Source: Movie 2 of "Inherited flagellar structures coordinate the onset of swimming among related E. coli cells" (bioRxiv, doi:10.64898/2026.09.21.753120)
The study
The authors follow single Escherichia coli (K-12 MG1655) over many generations in a mother machine, a microfluidic chip of narrow dead-end growth trenches (25 × 1.4 × 1.4 µm) opening onto a channel of flowing medium. They record flagellar gene expression and use exit from a trench as the readout of swimming.

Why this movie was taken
It follows late (Class III) flagellar gene expression in many trenches side by side. Red is PrpsL-mKate2, a constitutive marker showing all cells; yellow, overlaid, is PclassIII-mVenus, a transcriptional reporter (flgM promoter) for the late flagellar genes, which depend on the sigma factor FliA. The caption says only E. coli; the text implies wild type. No traps are mentioned, so cells can leave. Medium is switched to conditioned medium (filtered from a grown culture) at 0 min. The printed clock runs from -12 to 885 min, about 3 min per frame. 37°C. Scale bar 10 µm. Which trench end is open is not labelled.

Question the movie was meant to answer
After the switch to conditioned medium, do cells express the Class III reporter, when and in which cells, and do any cells leave the trenches?

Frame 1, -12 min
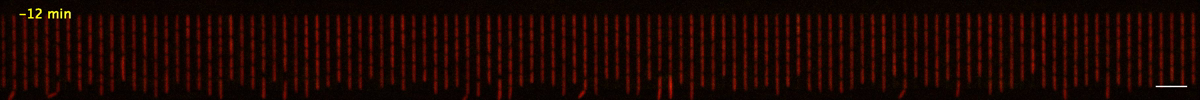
Each trench holds a single file of E. coli descended from a mother cell at its closed end. As the cells grow and divide, they push their siblings toward the open end, where flow carries them off. That end is probably the lower one, since a few cells there stick out past the trench and lie bent, as if pushed by flow.

Swimming depends on a gene cascade known from other work: FlhDC switches on the Class II genes, which build the hook and basal body and supply the sigma factor FliA. The anti-sigma factor FlgM holds FliA inactive until a finished hook exports FlgM, and free FliA then transcribes the Class III genes for flagellin, motor stators and chemotaxis. The mVenus reporter therefore reads late-gene transcription, not flagella or swimming itself. The experiment asks whether conditioned medium, depleted of nutrients and carrying secreted products, triggers this step and lets cells swim out.

Twelve minutes before the switch, the population is packed and apparently growing without a swimming programme. PrpsL-mKate2 marks long rods end to end in nearly every trench, separated by dark gaps at cell boundaries, while Class III signal is little or none. Slight differences in hue between cells are too weak to call expression.

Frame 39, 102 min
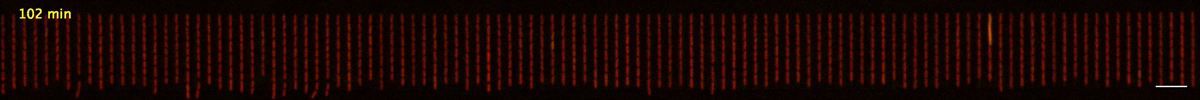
The cells slow their growth and divide down to a smaller size as they adapt to conditioned medium. The outward push of the files implied a doubling near 22 min before the switch and only about 45-50 min within the first quarter hour after it. By about 100 min it has partly recovered, to about 35 min. Gaps in mKate2 meanwhile close up from about 4.6 to 3 µm apart, mostly within the first hour, so division outpaced elongation. Models of nutrient downshift predict just this priority of division over growth (PMC10163005). The files stay full, and cells at the presumed mouths keep changing between bent and straight, which fits pushing and flow and gives no sign of swimming.

Late flagellar transcription stays low in most cells, but by 102 min a few look slightly stronger in mVenus. One trench stands out: a closed-end cell, already about 10 µm long and undivided at 84 min, brightens in place from about 93 min. It did not swim in. It is an elongated mother cell whose FliA has probably been released from FlgM, but its failure to divide suggests a stressed or abnormal cell, so it cannot yet stand for the population's response.

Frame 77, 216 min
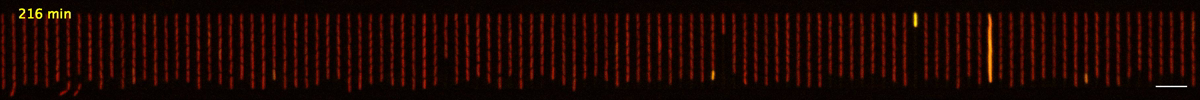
Individual cells are now committing to late flagellar transcription while most of their siblings stay near baseline. From about 114 min, scattered single cells or adjacent pairs, perhaps sisters, become intensely positive for mVenus. Most brighten within 10-20 min of the first visible signal. A closed-end lineage instead builds over about 55 min, as expected if FliA is freed cell by cell.

The first departures follow, and some are caught under way. In one trench the brightest cell leaves first; at 132 min two remaining sisters have drawn about 4 µm apart with the dim siblings ahead of them gone, and by 135 both have left. In another, a mid-file cell jumps about 8 µm to the mouth between 159 and 162 min, opening a gap behind, and is gone at 165. Growth moves a file only about 1-2 µm per frame and leaves no gap, so swimming that shoved siblings out is the best explanation. By 216 min the slow closed-end lineage has lost all but one cell. Dim closed-end cells elsewhere partly refill emptied trenches, doubling in about 40 min.

The early bright cell is a filament: it lengthens steadily to about 22 µm without visible division. Its mVenus peaks near 150 min, then weakens relative to mKate2, probably as transcription slows and growth dilutes the reporter. It stays, so reporter activation alone does not ensure exit.

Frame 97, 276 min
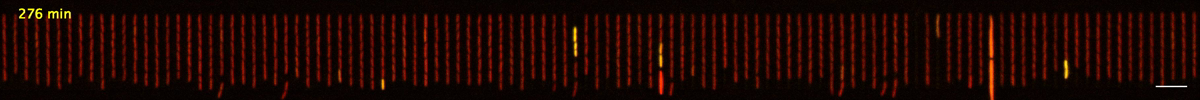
Late flagellar transcription now recurs as brief pulses in scattered cells, many followed by departure. In one trench, faint mVenus at 225 min becomes intense by 237; by 243 the positive cell and its mouth-side siblings are gone, while dim cells nearer the closed end remain. The positive cells are often adjacent pairs, probably sisters inheriting the same FliA activity.

One pair is caught leaving. It brightens at 258 min, slides about 5 µm toward the mouth between 267 and 273 while a gap opens behind it, and is gone with everything ahead by 276. Only two closed-end relatives stay, themselves turning moderately positive. Also strong is the trench left at 216 min with only a bright closed-end cell: it is empty by 219 and stays empty. No sibling lay behind to push that cell out, so swimming is likely, though lysis is not excluded.

Not every positive cell leaves promptly. One pair stays for about 40 min behind a swollen, elongating cell with intense mKate2 but little mVenus, which may be stressed and plugging the trench. The old filament now reaches past the mouth and shows a gap by 267 min, probably a late division, with mVenus still fading: growth, not swimming, carries it outward.

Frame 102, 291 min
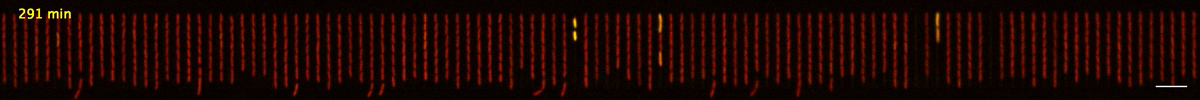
Some late-gene-positive cells now shuttle inside their trench, as swimmers would. In one trench that has lost most of its dim siblings, the mVenus-positive chain slides mouthward at 276 min, back by 279, and is spread out along the trench at 282-285. At 288 the positive cells lie 15-20 µm from the closed end; at 291 two lie within 9 µm of it. Growth and flow push cells outward, so this return is the best evidence of motility so far, and it shows that a motile cell need not leave at once.

Other positive cells near mouths disappear between views, one with most of its siblings left in place. They may have swum out, but at the mouth ordinary pushing could also expel them.

The swollen cell with high mKate2 leaves between 285 and 288 min together with the intense cell directly behind it, while that cell's weaker neighbour stays where it was. Perhaps the motile cell finally shoved the plug out, or escaped once it gave way.

The old filament vanishes whole between 288 and 291 min, emptying its trench. This is too abrupt for growth alone; flow dragging on its protruding end is likely, though lysis or swimming remains possible.

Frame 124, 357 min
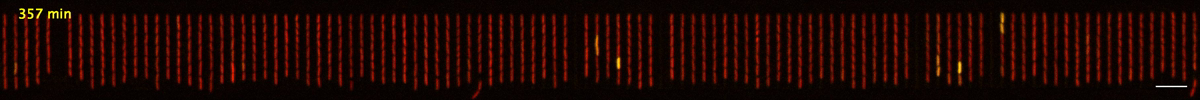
Late flagellar transcription behaves as a transient state passed down a lineage, and it ends in at least two ways. In one trench the closed-end lineage keeps strong mVenus for about an hour while growing and dividing, to a chain of about four by 345 min. At 354 the whole chain has moved about 6 µm off the closed end and the dim siblings ahead are gone; by 357 the trench is empty. With no cells behind to push them, swimming that shoved the siblings out is likely. In another trench, closed-end positive cells instead weaken as the lineage lengthens, as expected if FlgM again restrains FliA and growth dilutes a stable reporter.

The pair that returned from the mouth is gone by 300 min. Another positive group repeats that behaviour more plainly: a positive cell lies 8-12 µm from the closed end at 324, back within 6 µm at 327, near the mouth at 330 and bent into the flow at 333, and the trench is empty by 336. Both trenches stay empty, so these cells were motile before they left.

New pulses keep starting independently, some at the closed end and others mid-file or near the mouth. Most files remain dim and full, with cells still emerging at mouths, so growth continues.

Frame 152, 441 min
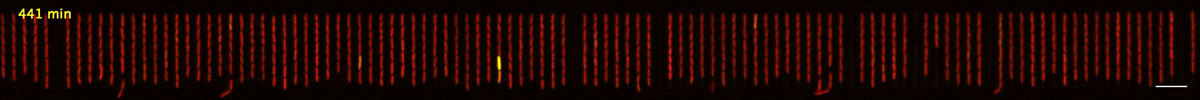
Two closed-end lineages switch on almost in step and then leave by swimming, the clearest cases yet. In one, a cell is mVenus-positive by 366 min and its probable sister follows. They become a chain that loosens and re-forms, has separated with no dim siblings ahead by 414, is one cell at 417, and has gone by 420. In the other, a sister lies about 7 µm ahead of its partner at 408, is back beside it at 411, and both are gone by 417. So about 40-55 min separates visible reporter from exit here, much of it probably spent as dividing sisters finish their flagella.

Mid-file pulses run faster: several positive cells vanish with their mouth-side siblings within about 15 min of first signal, probably because assembly begins with the earlier Class II genes. One sister darts about 6 µm ahead at 390 and is gone by 393, whereas its partner drifts steadily mouthward for about 35 min, weakening. An elongating positive cell rides outward on growth until 399, then jumps 3 µm clear of its file and is gone by 405, so even it may have swum at the end.

A lineage whose mVenus has already faded loses about 20 µm of cells between 381 and 384, leaving a few dim survivors that slowly regrow. Its flagella may have outlasted late transcription. Elsewhere another closed-end lineage fades further, and new pulses appear by 441.

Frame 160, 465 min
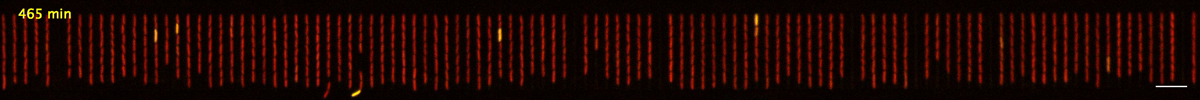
A late-gene-positive cell is now caught partway through leaving under what looks like its own power. In one mid-file cell, mVenus climbs from faint at 441 min to intense by 456. It edges away from the cells behind at 459, lies near the mouth at 462 with a dim sibling ahead of it and an empty gap behind, and by 465 both are gone. The siblings behind stayed put, so growth did not push it; swimming that shoved passive siblings out is the best explanation. Only about 20 min separates visible mVenus from exit.

Two other positive mid-file cells vanish with their mouth-side siblings, one by 444 and one by 459, while closed-end siblings remain to regrow the files. One of those files then produces a new positive cell.

Exit can also stall. Another positive cell shifts abruptly about 7 µm to its mouth by 450 and hangs there bent for 15 min. A dim sibling directly behind moved with it, leaving a gap between them and the rest of the file. The two are probably still joined, so a passive sister may be holding the positive cell against the flow. Elsewhere, a closed-end pulse strengthens and new ones begin.

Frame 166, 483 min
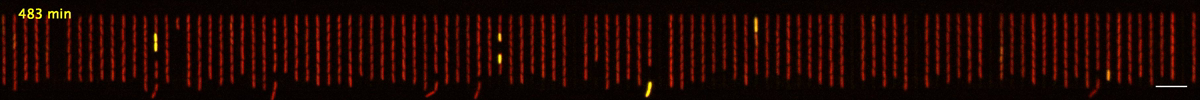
The best exit sequence so far happens here. A late-gene-positive cell sits near the closed end through 474 min, lies about 15 µm away near the mouth at 477 with a dim sibling ahead, and is gone by 480. It leaves one dim cell at the closed end, too little growth to have pushed it that far in 3 min, so swimming that shoved siblings out is the natural reading.

The timing varies between cells. Another cell, low in its file, goes from faint mVenus at 471 to intense at 474 and is bent at the mouth by 480 with a gap behind it, so exit can begin within about 10 min of visible reporter. It then stalls at 483. The earlier stalled cell finally disappears at 483, after roughly half an hour, probably detached by flow.

Other positive pairs seem to be becoming motile: one separates, closes up and separates again, while a gap opens ahead of another, releasing its dim siblings mouthward. A closed-end positive cell simply persists.

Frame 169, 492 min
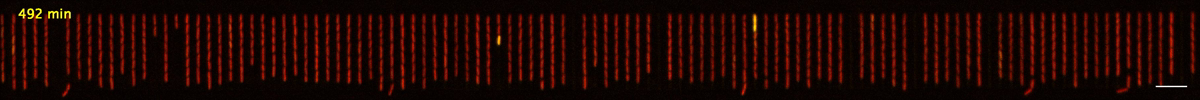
Positive sisters leave one at a time, so each seems to become motile on its own schedule even though late transcription came from a shared ancestor. One intense pair, with a gap already open ahead of it, is down to a single cell by 486 min, with the dim mouth-side siblings nearly gone, and that cell has left by 489. The short dim lineage at the closed end barely lengthens, so it could not have pushed them out. Swimming is the likely cause.

The pair that had been separating also loses its mouth-side member by 486. Its partner stays beside the dim siblings through 492 with an empty trench ahead and weaker mVenus, so it is free to leave but does not. Perhaps it has too few working flagella, or faces the closed end.

The positive cell stalled at its mouth is gone by 489, probably taken by flow. Another near the mouth drifts outward about 1 µm per frame and vanishes by 492, which growth alone could explain. The closed-end positive cell persists.

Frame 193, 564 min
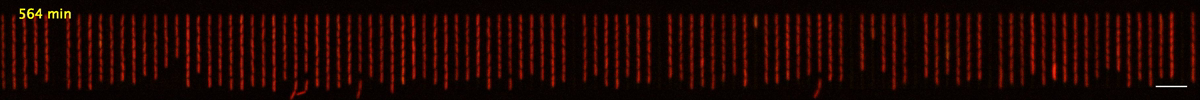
Late flagellar transcription is now in a lull: a few pulses start here, mostly low in their files, and by 564 min no cell is intensely positive. The strongest shows a cell working its way out. A cell near a closed end gains mVenus by about 501, then shifts mouthward and back repeatedly while intensifying: out at 516, back at 519, about 3 µm out at 528, back at 531, out again at 534. By 537 it and all its mouth-side siblings are gone, while a short dim lineage stays and begins to regrow. Growth cannot reverse like this, so the cell was probably swimming against the plug of passive siblings.

The long-persistent closed-end lineage divides into a chain and fades as growth dilutes the reporter. By 549-552 its chain has left the closed end, at 555 cells are back there, and by 564 one weakly positive cell lies at that end and the rest have left. A return inward suggests motility, so flagella may outlast peak late-gene transcription.

The partner left behind at 492 instead elongates, fades and drifts steadily out by 564 as siblings grow behind it, so growth probably expelled it.

One surviving dim lineage lengthens nearly threefold in 72 min, a doubling near 50 min. Conditioned medium thus supports steady growth, though at less than half the rate before the switch.

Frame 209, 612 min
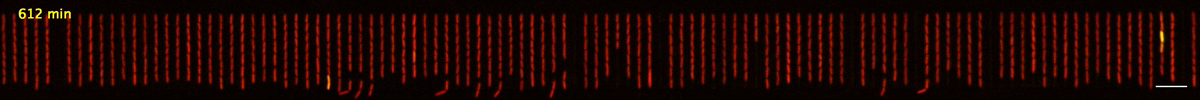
The lull ends: late flagellar transcription restarts independently in at least five lineages. The clearest ends in probable swimming. A cell several micrometres from its closed end is clearly mVenus-positive by 573 min and intense by 588, shifting slowly mouthward with its file. At 594 it has jumped about 3 µm, opening a gap behind, and by 597 it and all its mouth-side siblings are gone, while the short dim lineage behind remains and slowly regrows by 612.

A second lineage brightens on a similar schedule but is carried steadily outward. A weaker positive cell ahead of an intense pair hangs bent at the mouth from 594 to 603, and all three are gone by 606, with siblings close behind. About 10 µm of cells left in one 3 min step, too much for growth; swimming, or flow pulling a chain that was still joined, could explain it. A briefly positive cell near another mouth is ambiguous.

The weakly positive cell left at a closed end at 564 roughly doubles in length while mVenus fades, so a late-transcription lineage can stop expressing and refound a dim file. By 612, new pulses are strong at one mouth and in a previously faint lineage nearer a closed end.

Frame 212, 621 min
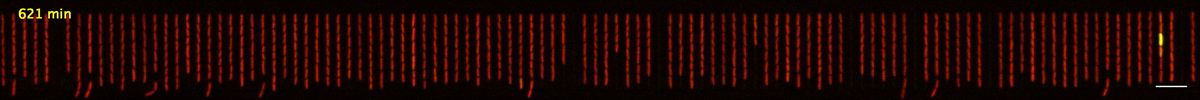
Late flagellar transcription continues in few lineages, and the one clear departure cannot be credited to swimming. The mVenus-positive cell at the mouth at 612 min is gone by 615, while the dim siblings behind it advance only about 1 µm, so their growth alone did not push its whole length out. But dim mouth cells in nearby trenches, already separated from their files, vanish in the same 3 min, so flow can strip cells lying there without any flagellar programme. Exit from the mouth is therefore weak evidence for motility.

The dim files keep pushing outward at a rate that implies a doubling of about 45 min, so growth in conditioned medium remains steady.

The strong pulse nearer a closed end behaves differently. The cell remains intense to 621 and shifts only slightly mouthward, with a weaker positive neighbour, probably its sister, just beyond. FliA is presumably active there, but neither cell moves as a swimmer would. A mid-file lineage stays faintly positive, and another cell near a mouth looks weakly positive at 621.

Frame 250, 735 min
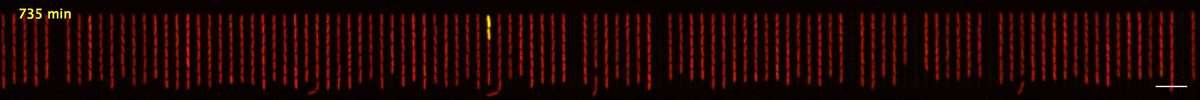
Late flagellar transcription stays sparse, but two strong pulses end in probable swimming. The cell I judged at 621 min not to move like a swimmer is gone by 636, with all its mouth-side siblings. The closed-end lineage gained only about 2 µm, too little to expel them. Likewise, a lineage without obvious mVenus at 645 carries a faint pair, probably sisters, by 654 and an intense one by 660; at 672 the pair and everything mouthward, about 18 µm of cells, is gone in a single 3 min step, leaving about 7 µm of dim cells. Only about 20 min therefore separates first visible reporter from exit.

Both remnants refound their files, doubling in roughly 50 min. Cells that stay off thus preserve the lineage while motile relatives disperse.

Not every activation escalates: one closed-end cell is weakly positive at 660 and fades by 696. A cell at another mouth brightens for about 10 min and is gone by 648, its exit ambiguous. Another closed-end lineage, weakly positive from about 705, is an intense chain by 735, so FliA is probably newly active there. Most files remain dim and full.

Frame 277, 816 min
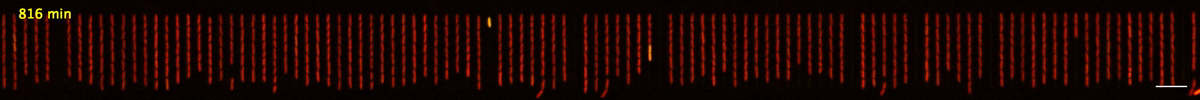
Swimming probably disperses the closed-end lineage that was intense at 735 min. By 750 its chain has broken into four separated mVenus-positive cells, one about 16 µm from the closed end, and nearly all the dim siblings are gone. With no cells behind to push them, free movement explains this best. Only one cell, at the closed end, remains by 762. It lengthens until 801 and is about half as long by 804, so it probably divided and lost a daughter, which was free to leave. Late transcription is probably slowing in the remaining, dimmer cell.

A second lineage repeats the pattern: undetected at 774, it holds a weakly positive pair nearer the closed end by 783 and one intense cell by 801. By 807 both cells and their mouth-side siblings are gone, leaving about 7 µm of dim cells.

A third splits. A mid-file cell is positive from about 783; by 795 it and everything mouthward have left, while a relative directly behind stays and strengthens through 816 with the path to the mouth open. Activation in kin therefore does not mean they leave together.

Two cells near other mouths brighten where they lie over about 10 min and are gone by 747 and 768; at the mouth, growth or flow could have removed them. Most lineages stay off.

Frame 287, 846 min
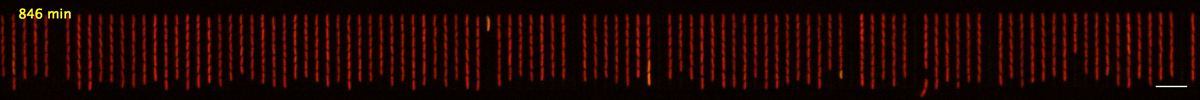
Late flagellar transcription persists in a few lineages, but no positive cell clearly swims out. The intense mid-file cell, with its path to the mouth already open at 816 min, instead resolves into two joined or adjacent sisters. They lengthen together from about 5 to 8 µm and ride steadily to the mouth by 846. Elongation of the siblings behind, plus their own, accounts for this smooth advance without swimming. Their mVenus also weakens relative to mKate2, probably because transcription is slowing and growth dilutes the reporter. Strong late-gene expression and a free exit are therefore not sufficient for prompt escape; functional flagella may be too few.

The lone closed-end survivor likewise lengthens and fades, apparently refounding a less active lineage, while the 7 µm dim remnant reaches about 12 µm, doubling in roughly 40 min. A weakly positive mid-file cell elsewhere drifts outward with its file. By 846 another cell near a mouth is newly positive, probably a fresh pulse, while dim mouth cells continue to be stripped by flow.

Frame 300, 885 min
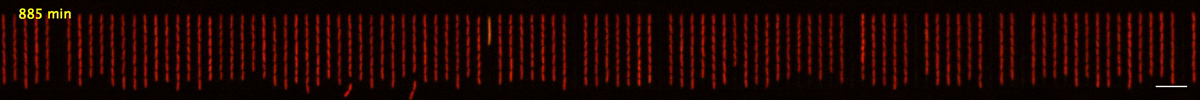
Late flagellar transcription sweeps one more closed-end lineage, which probably swims out. Its mVenus is faint at 858 min, clear by 864 and an intense chain by 873, when the dim mouth-side file is already shorter. By 876 the whole trench is empty and it stays so. No cells lay behind to push, so swimming that shoved siblings out is likely. Only about 20 min separates visible reporter from exit, and this lineage leaves no remnant to refound its file.

The sisters that rode to a mouth leave one after the other, the first by 849 and the second, after bending into the flow at 864, by 867; growth and flow are sufficient. The newly positive mouth cell is gone by 855, its cause ambiguous.

The lone closed-end survivor roughly doubles to 8-9 µm without visible division while mVenus fades, and the dim remnant nearly refills its trench. The population thus ends mostly dim and growing: in conditioned medium, late transcription comes as rare, asynchronous pulses that release some lineages.

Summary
FlhDC starts flagellar construction. A finished hook exports FlgM, freeing FliA to transcribe the late genes that PclassIII-mVenus reports. At -12 min almost every trench held a growing file with little or no late transcription. After the switch to conditioned medium, growth slowed from a doubling near 22 min to about 45-50, recovered briefly to about 35, then settled at 40-50; cells shortened by about a third within the first hour. Apart from one filament bright by 102 min, strong mVenus appeared from about 114 min in scattered cells, often probable sisters. About 70 strong pulses followed, in about half of the 112 trenches. They were most frequent between 200 and 300 min, about 20 in that time, and fell to about 5 per 100 min after 500. Some positive cells shuttled back and forth within their trench (288-291, 324-330, 408-411, 516-534 min) before leaving, often with the dim siblings ahead of them. Where closed-end cells remained, they regrew the file; where none did, trenches stayed empty. Other positive cells faded, probably as transcription slowed and growth diluted the reporter, or rode outward on growth. By 885 min most lineages were dim and growing, one fading positive cell remained, and eight trenches were empty, one of them the filament's.

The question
Partly. Expression is clear: after the switch, a minority of cells activate late transcription, recurrently from about 114 min to 873, at closed ends, mid-file or near mouths, while most stay dim. Cells do leave. Swimming is well supported, though inferred, when positive cells return inward, jump ahead of their file (159-162, 474-480 min), leave mid-file while those behind stay (462-465), or empty whole trenches (351-357, 873-876). The movie also gives its own comparison: of 46 sudden losses of 8 µm or more of a file, 36 involved an intensely positive cell and two a lineage whose reporter had faded. The eight all-dim losses were strippings that left about 14 µm or more of file. Departures at mouths are therefore ambiguous. In other work, wild-type lineages abruptly left similar trenches and a motor-dead strain did not (PMC13716390). Flagella are not visible and frames are 3 min apart. Nor can 12 min of baseline show that conditioned medium caused the pulses: in MG1655 with working or motor-dead flagella, sparse flagellar pulses also occur in constant medium (PMC13716390).

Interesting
First, late transcription seems to be a late, rare step. In the companion Class II movie, pulses are already present before the switch and spread to most trenches after it, whereas here at most about five trenches are strongly positive in any frame checked. Display scales differ, so the comparison is rough, but it fits a cascade in which few Class II pulses go on to free FliA. Both reporters in the same cells would test it.

Second, late transcription does not guarantee escape. Visible reporter preceded likely swimming exits by roughly 10-60 min, shortest in mid-file cells and longest in some closed-end lineages, yet some positive cells stayed or faded despite an open path. They may have too few working flagella, or motors that are not turning. The variation is clear, its cause a guess; flagellin and hook labelling with faster imaging would test it.

Third, activation often spares the closed-end cells, which refound a dim file while relatives leave. This could divide a lineage between dispersers and residents, but trench geometry may simply retain cells behind the swimmer. I am confident of the pattern and unsure of its function; lineage statistics against shuffled positions, with a non-motile motor mutant, would help.

